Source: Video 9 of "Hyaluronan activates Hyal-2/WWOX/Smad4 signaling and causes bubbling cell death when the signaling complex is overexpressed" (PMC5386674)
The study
The authors add high-molecular-weight hyaluronan (HA) to cultured cells and test whether Hyal-2, WWOX, Smad4 and p53 interact and move within cells. One method is time-lapse FRET microscopy with three fluorophores, in which energy can pass from ECFP to EGFP to DsRed monomer when they are very close.

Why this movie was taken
If Video 9, it is the negative control. Human prostate cancer DU145 cells were transiently transfected with untagged ECFP, EGFP and DsRed monomer, cultured overnight and given HA (25 μg/ml). The single panel shows computed FRET signal (FRETc), not cell outlines; the colour bar, labelled DeltaF/F, runs from black (low) through purple, blue, cyan and green to pale yellow (high). Coloured ellipses are measurement regions ROI 1-4. The printed clock runs from about 0 to 1485 min over 100 frames, about 15 min apart (the legend says 20 min). Scale bar 50 µm.

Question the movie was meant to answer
Does FRET signal change in these cells after HA, and if so, when and where?

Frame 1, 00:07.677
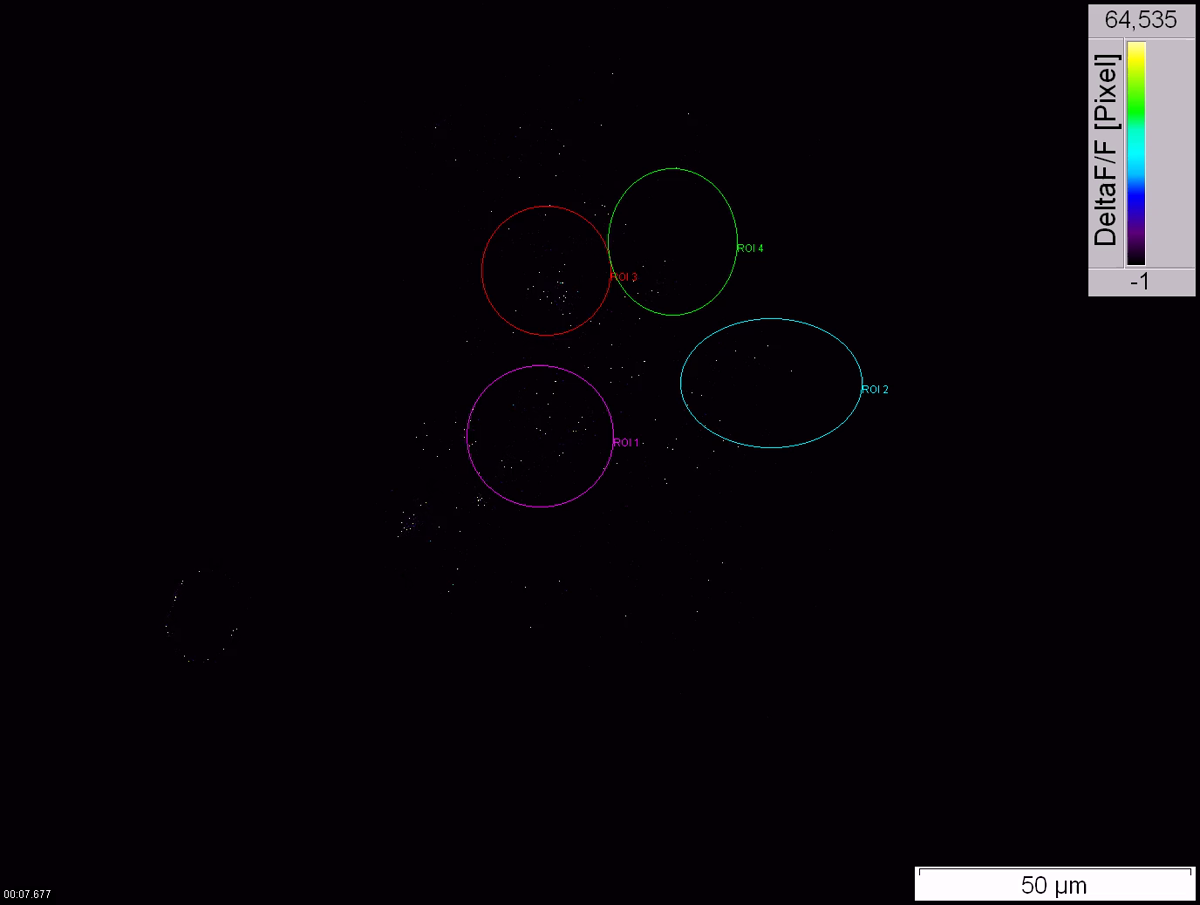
These are DU145 cells, a human prostate cancer line, probably one to each measurement region, since the regions are about 25-30 µm across. In the pathway under study, extracellular HA is proposed to engage Hyal-2 at the cell surface and bring it together with WWOX and Smad4, which then move toward the nucleus; p53 is tested as another partner. If this is the control, the cells carry none of those proteins as tags. They make only free ECFP, EGFP and DsRed monomer, small proteins that normally diffuse through cytosol and nucleus. Energy passes between them only within about 10 nm, so without binding partners they should meet only by chance, more often where expression is high. The experiment asks whether HA alone raises that signal.

At the start, the cells show almost no FRETc. Isolated pixels scatter across them, loosely grouped in ROI 1 and ROI 3, sparse in ROI 2 and ROI 4, with a small cluster and a faint ring about 12 µm wide outside the regions. No cell body, nucleus or membrane fills in, so there is no sign of a sustained complex. The ring may trace a rounded cell's edge. Single-pixel highs are probably noise from dividing by weak fluorescence, so they set the baseline, not an HA response.

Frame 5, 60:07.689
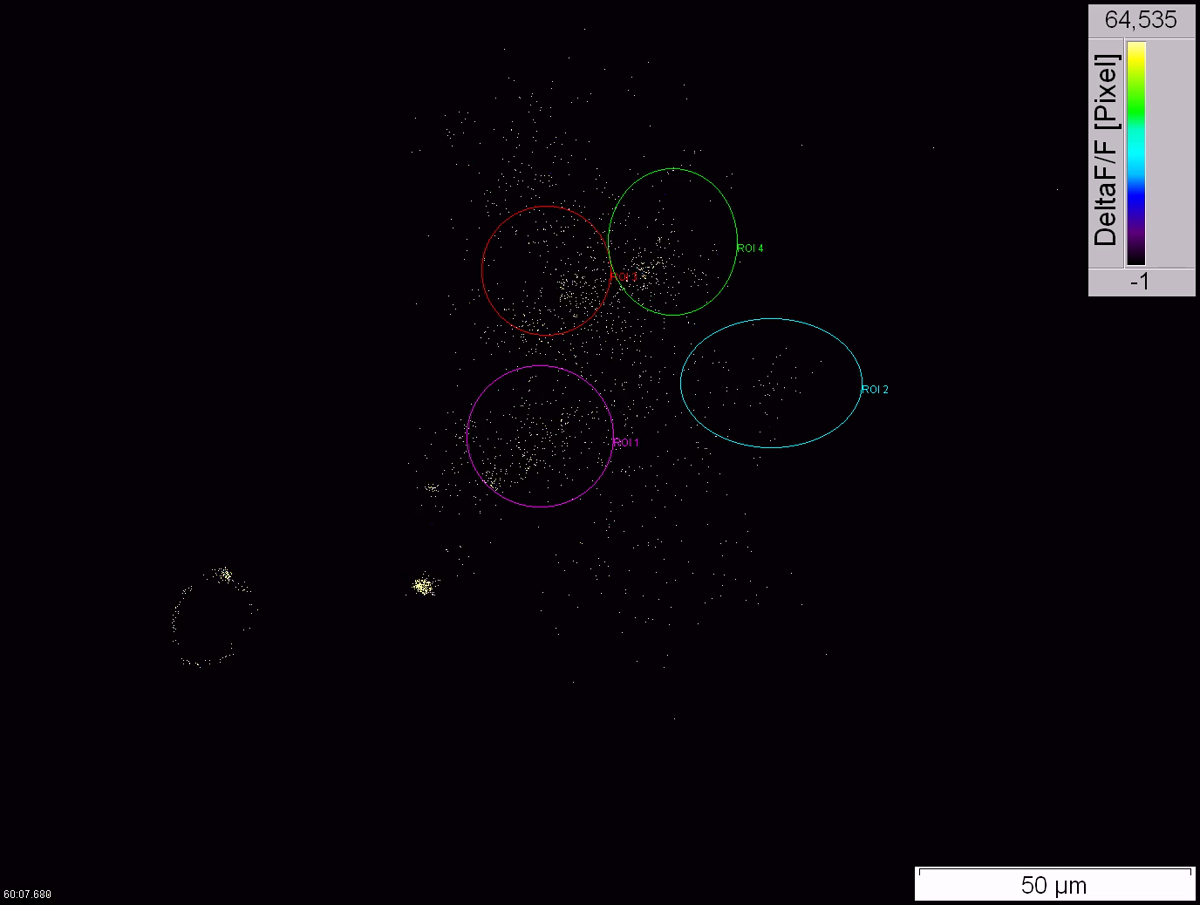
Within an hour of HA, the cells give more scattered FRETc, but nothing that looks like a sustained complex. The dots are now denser through ROI 1, along the facing sides of ROI 3 and ROI 4, and in the spaces between regions, with ROI 2 still sparse. They remain isolated pixels, and no nucleus or membrane fills in. The rise was not steady: FRETc vanished almost everywhere at about 30 min, then returned stronger by 45 min. Such a synchronous blank is more likely a focus, illumination or baseline problem than every cell losing contacts at once, so the rise cannot yet be credited to HA.

The clearest change lies outside the regions. A compact focus about 4 µm wide, present by 45 min, is denser at 60 min, and another sits on the ring's edge. If this is the control, these are probably fluorophore concentrated in blebs, vesicles or cell fragments, since free proteins have no partner to gather them, though signal bleed-through could contribute.

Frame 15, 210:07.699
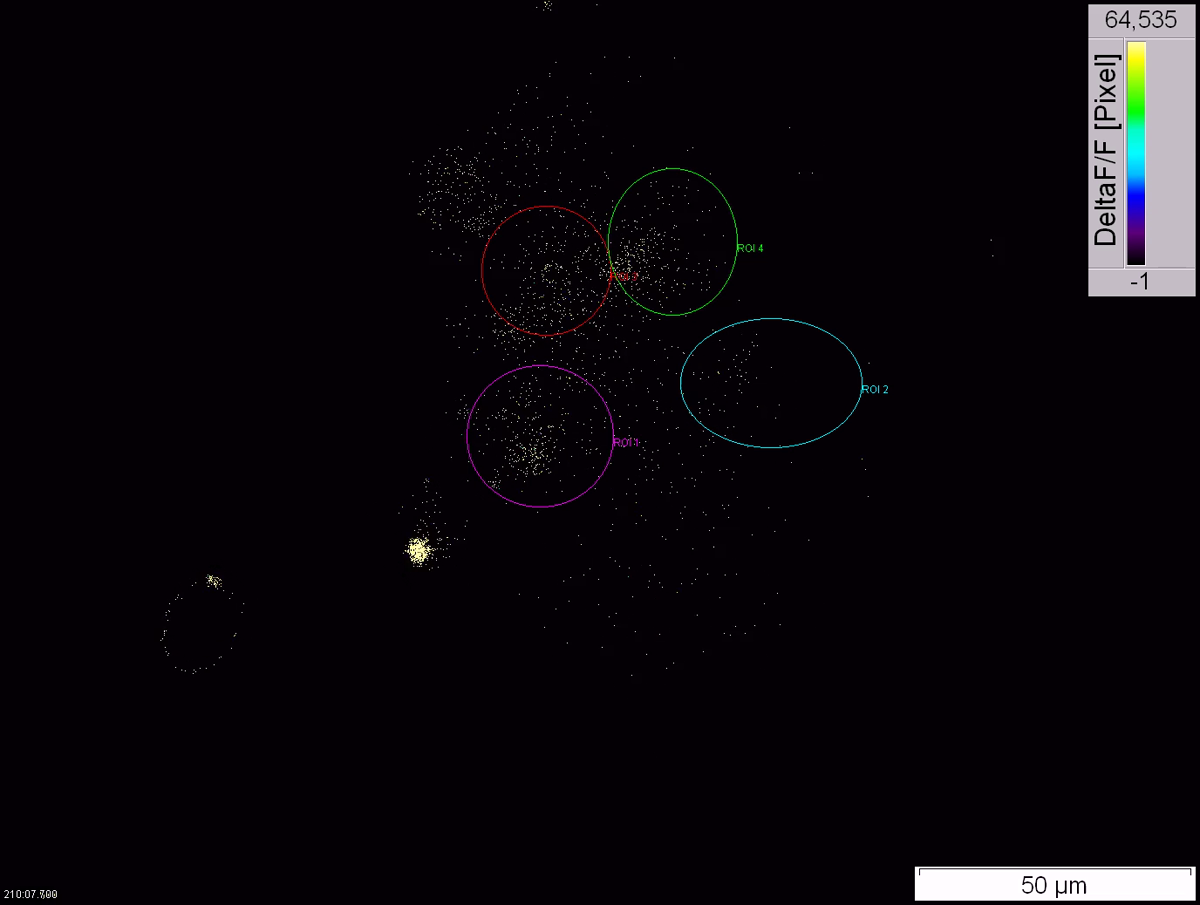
Between one and three and a half hours after HA, FRETc regroups within the cells but still shows no sustained complex. ROI 4 changes most: its scatter doubles by 180 min, with a compact bright spot at the border with ROI 3, then falls by a third and loses the spot by 210 min. ROI 1 and ROI 3 rise only slightly, and ROI 2 stays sparse. Scatter in ROI 1 gathers into a loose patch about 10 µm across, and another patch forms beside ROI 3, away from ROI 4. These probably mark thicker or fluorophore-rich cell regions as cells change shape.

At 195 min only, a patch about 10 µm across flashes up just outside ROI 1 and ROI 2. A floating dead cell drifting through would look like this, and the study's legends blame such cells for false signal.

The focus outside the regions moves about 6 µm, while the ring shifts about 2 µm another way, so field drift alone cannot explain it. Its core turns nearly solid mainly after 180 min, with loose scatter on the side facing ROI 1. This fits a bleb or fragment tethered to, or carried by, a cell, more than HA-driven complex formation.

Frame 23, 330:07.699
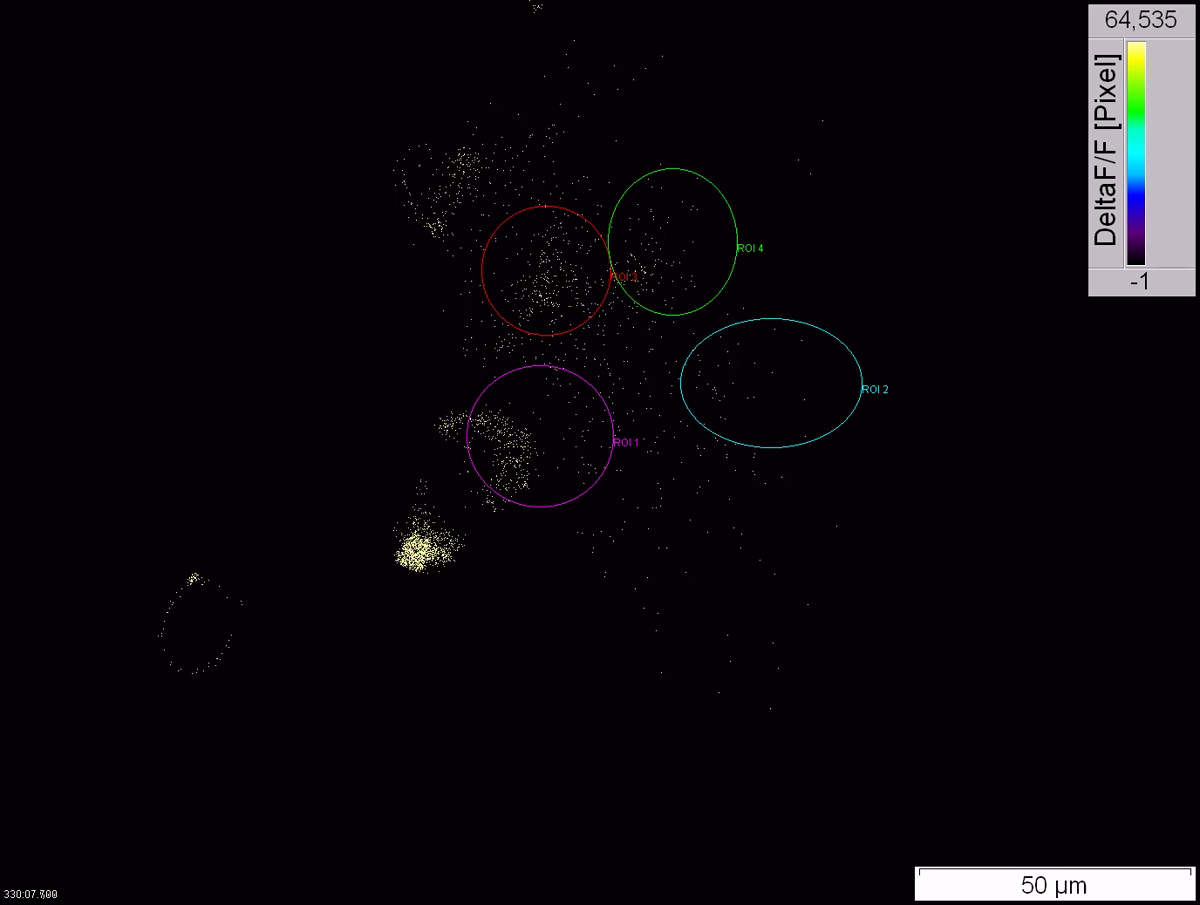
Three and a half to five and a half hours after HA, the cells redistribute FRETc rather than raise it together. ROI 4 and its border with ROI 3 thin out, mainly after 255 min, ROI 2 stays sparse, and ROI 3 keeps only loose scatter. In ROI 1 the patch becomes a curved band that extends beyond the region on the side away from ROI 2, probably as that cell changes shape or moves. An HA response shared by all cells should not raise one site while others fade.

The focus outside the regions grows steadily from about 240 min, from a core 4 µm wide to a lobed area 10-12 µm across, while staying in place. A detached fragment would not be expected to enlarge like this, so my earlier fragment idea weakens. A cell part still fed by cytoplasm, spreading or swelling, fits better. If DeltaF/F uses the starting image, cell material entering a once-dark area would also read very high without any complex forming.

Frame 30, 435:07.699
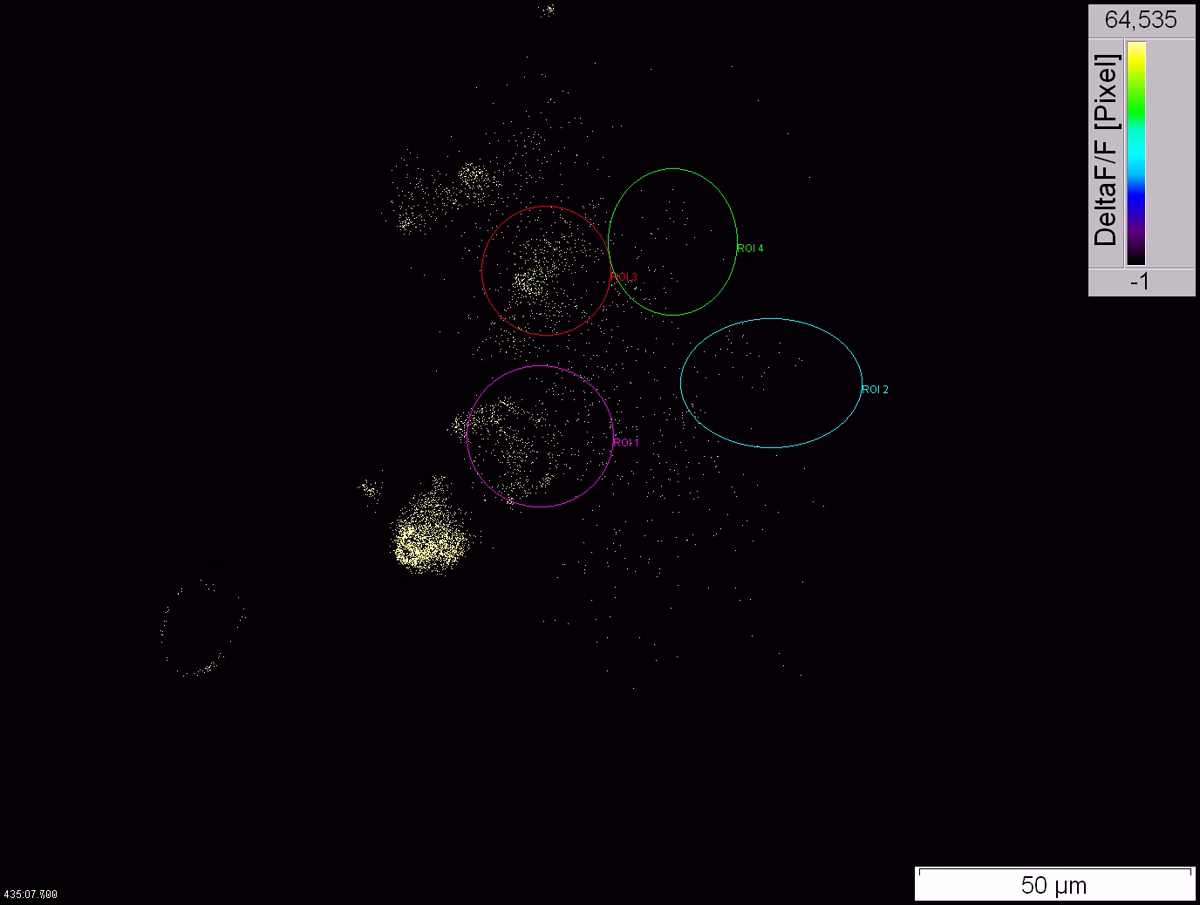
Between five and a half and seven and a quarter hours, most cells gain FRETc: scatter doubles in ROI 3 and rises by about half in ROI 1. Much of this comes in the last 15 minutes, and the faint haze beyond the regions also doubles, so a changing background or focus probably explains a large part. ROI 2 barely changes and ROI 4 fades further, unlike a common HA response.

The mass outside the regions becomes cell-sized. Dense FRETc spreads from its core through most of a pear-shaped area about 12 by 18 µm, with its base in place. The bleb idea now looks too small: this is more likely a compact or rounded cell body, or a large lobe of one, gaining fluorophore or thickness. Stress or death is possible, but nothing here shows it. Roughly 10 µm away, a new focus appears by 390 min and condenses to 3-4 µm, perhaps a protrusion or shed vesicle.

ROI 3 gathers its scatter into a denser patch, while the curved band in ROI 1 spreads out. Beside ROI 3, a small bright spot broadens to about 5 µm. These shape changes fit cells redistributing their contents.

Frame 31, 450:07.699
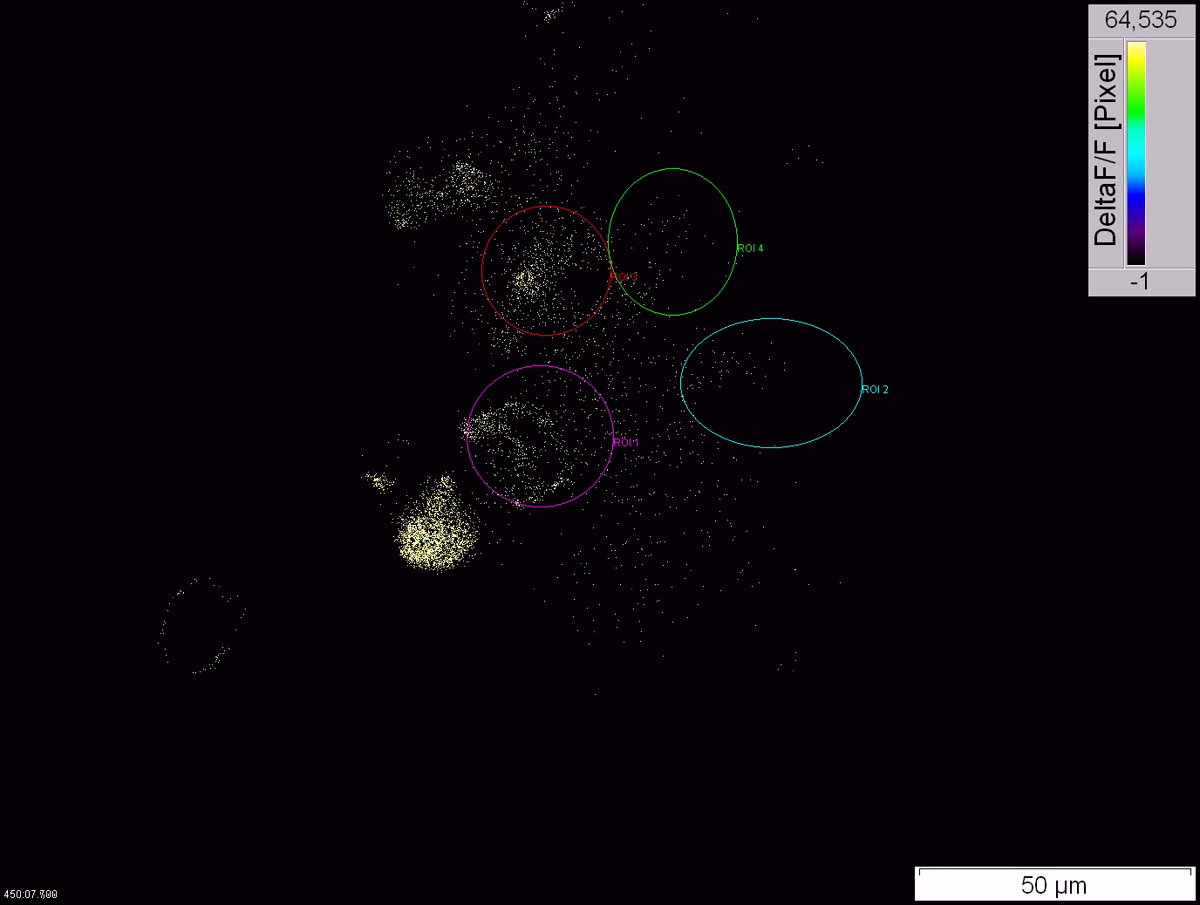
The cells gain FRETc together over these 15 minutes: scatter rises by about a quarter to a half in all four regions and beside ROI 3. ROI 2 and ROI 4 still hold few dots. The haze beyond the regions, which shows no cell shape, rises by half as well, so focus, illumination or background is a likelier cause than HA or a new complex.

The pear-shaped cell body outside the regions gains only slightly. It spreads its FRETc more evenly, filling its narrow neck and the side toward ROI 1, while its core looks slightly less solid. That fits contents redistributing or the cell changing shape better than new complexes forming at one site.

The cell body, the small focus beside it and the outer end of the curved band in ROI 1 all shift about 1-2.5 µm in roughly the same direction, while the ring and the ROI 3 patch barely move. The stage is therefore unlikely to have carried them. They may be parts of one cell, or neighbours that adhere and pull on each other, but one small step cannot settle this. Beside ROI 3, FRETc spreads from two foci into a more continuous patch, probably local cell reshaping.

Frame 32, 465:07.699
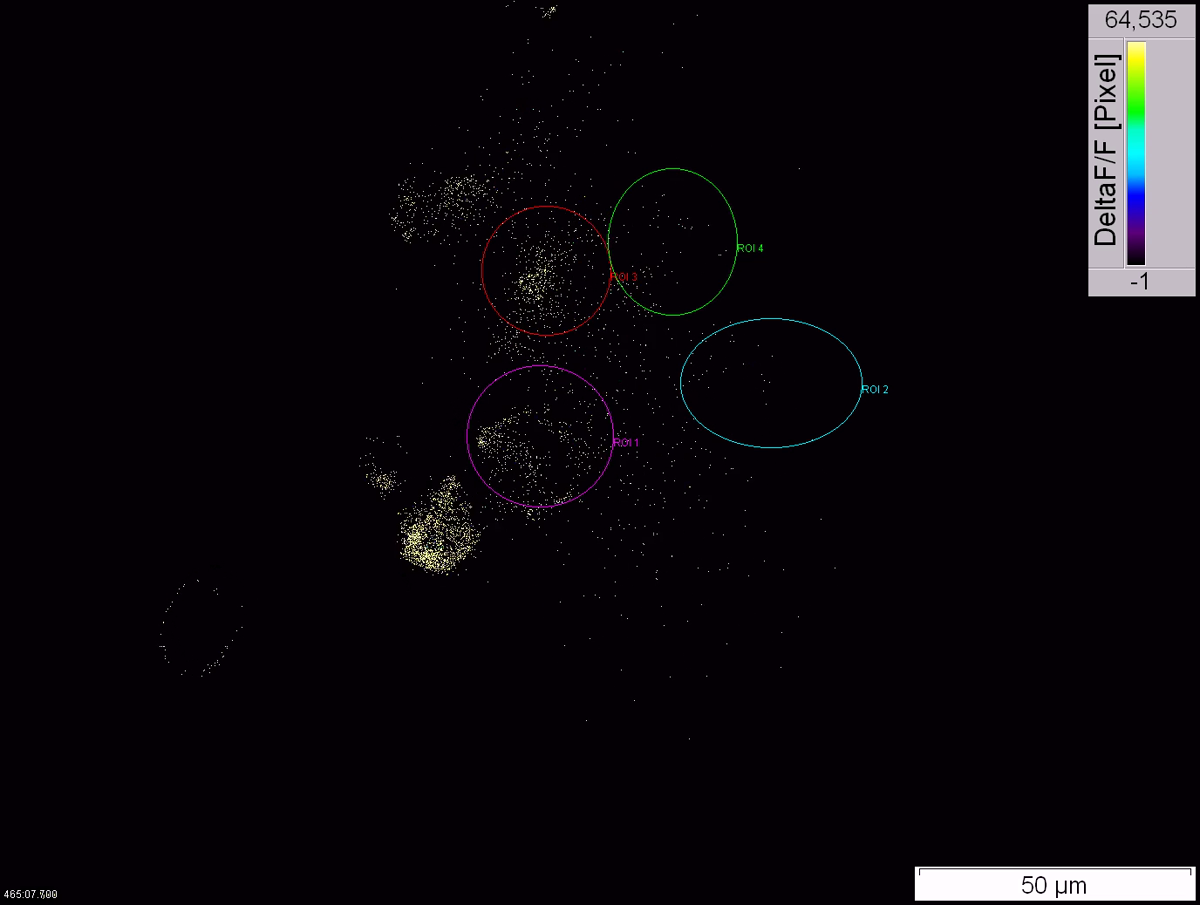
The cells lose some FRETc together over these 15 minutes, still without forming a shared complex. Dots thin in the pear-shaped cell body, ROI 1, ROI 2 and the patch beside ROI 3. A small focus or illumination change could cause that, so it is weak evidence for contacts breaking.

The pear-shaped cell body changes unevenly: a sparse area about 4 µm wide opens inside it, while its base and the side away from ROI 1 stay dense. It probably thinned there, or a vacuole or other compartment that excludes the fluorophores came into focus.

The outer end of the ROI 1 band moves about 3 µm inward, as if that cell edge retracted. The ROI 3 patch and its neighbour shift about 1-2 µm the same way, while the ring hardly moves. Since ROI 3 now joins in, neighbouring cells pulling on each other looks more likely than the single-cell explanation I offered. Stage drift still seems unlikely, though the faint ring is a weak reference.

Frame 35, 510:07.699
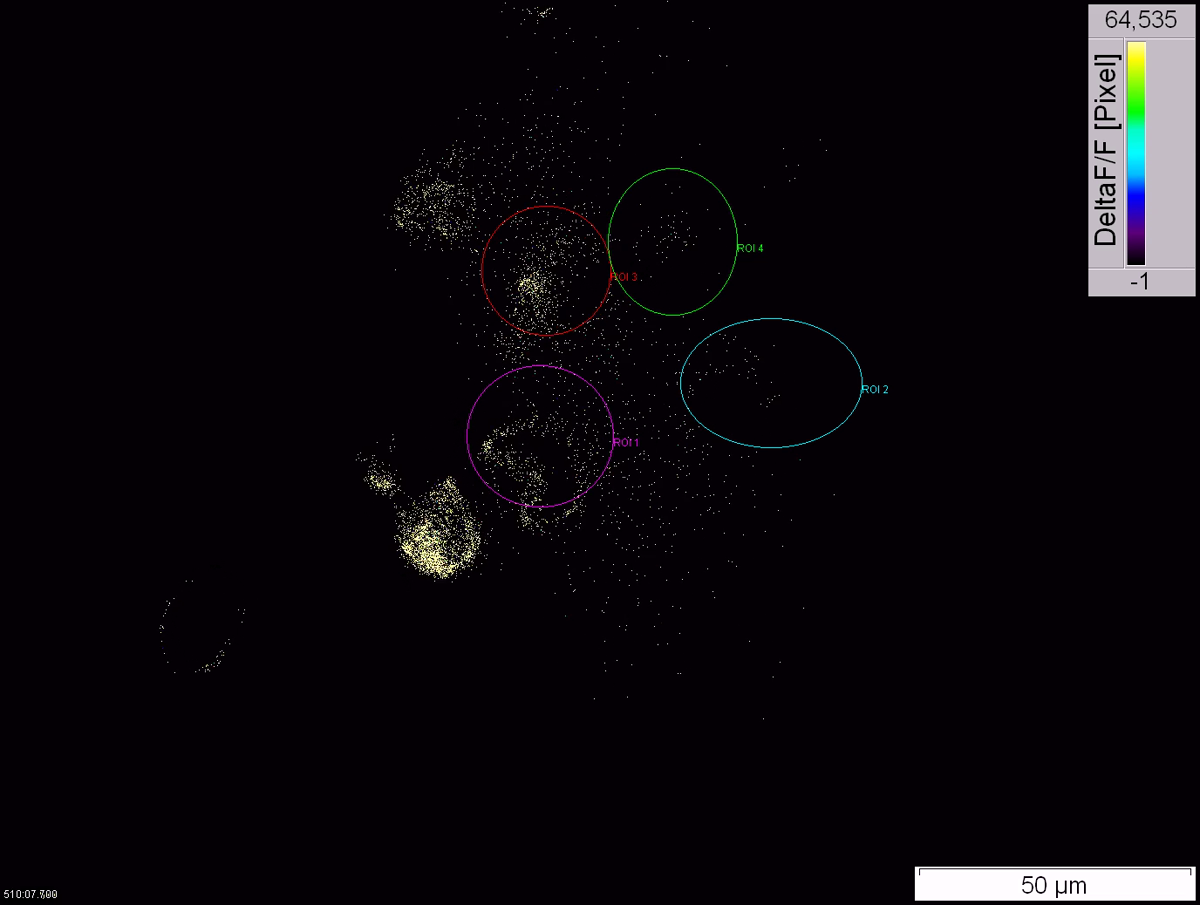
The cells still show no shared FRETc response. FRETc dips across most of them at 495 min and rebounds by 510 min, adding a few dots even in ROI 2 and ROI 4. Such a reversible swing is probably focus, illumination or noise, so the thinning at 465 min need not mean lost contacts.

Within individual cells, the pattern keeps changing. The pear-shaped cell concentrates FRETc in its base, away from ROI 1, while the sparse area shifts toward ROI 1, leaving a thin rim there. A vacuole or thinned region could shift this way. In ROI 1, a hollow about 8 µm wide becomes clearer inside the curved band. Free fluorophores normally enter the nucleus, so I would not assume it is one; a region already bright at the start would also read low.

Beside ROI 3, two foci merge into a rounded patch about 15 µm wide, probably a cell spreading or rounding. The cells no longer shift together, which weakens my idea of mutual pulling.

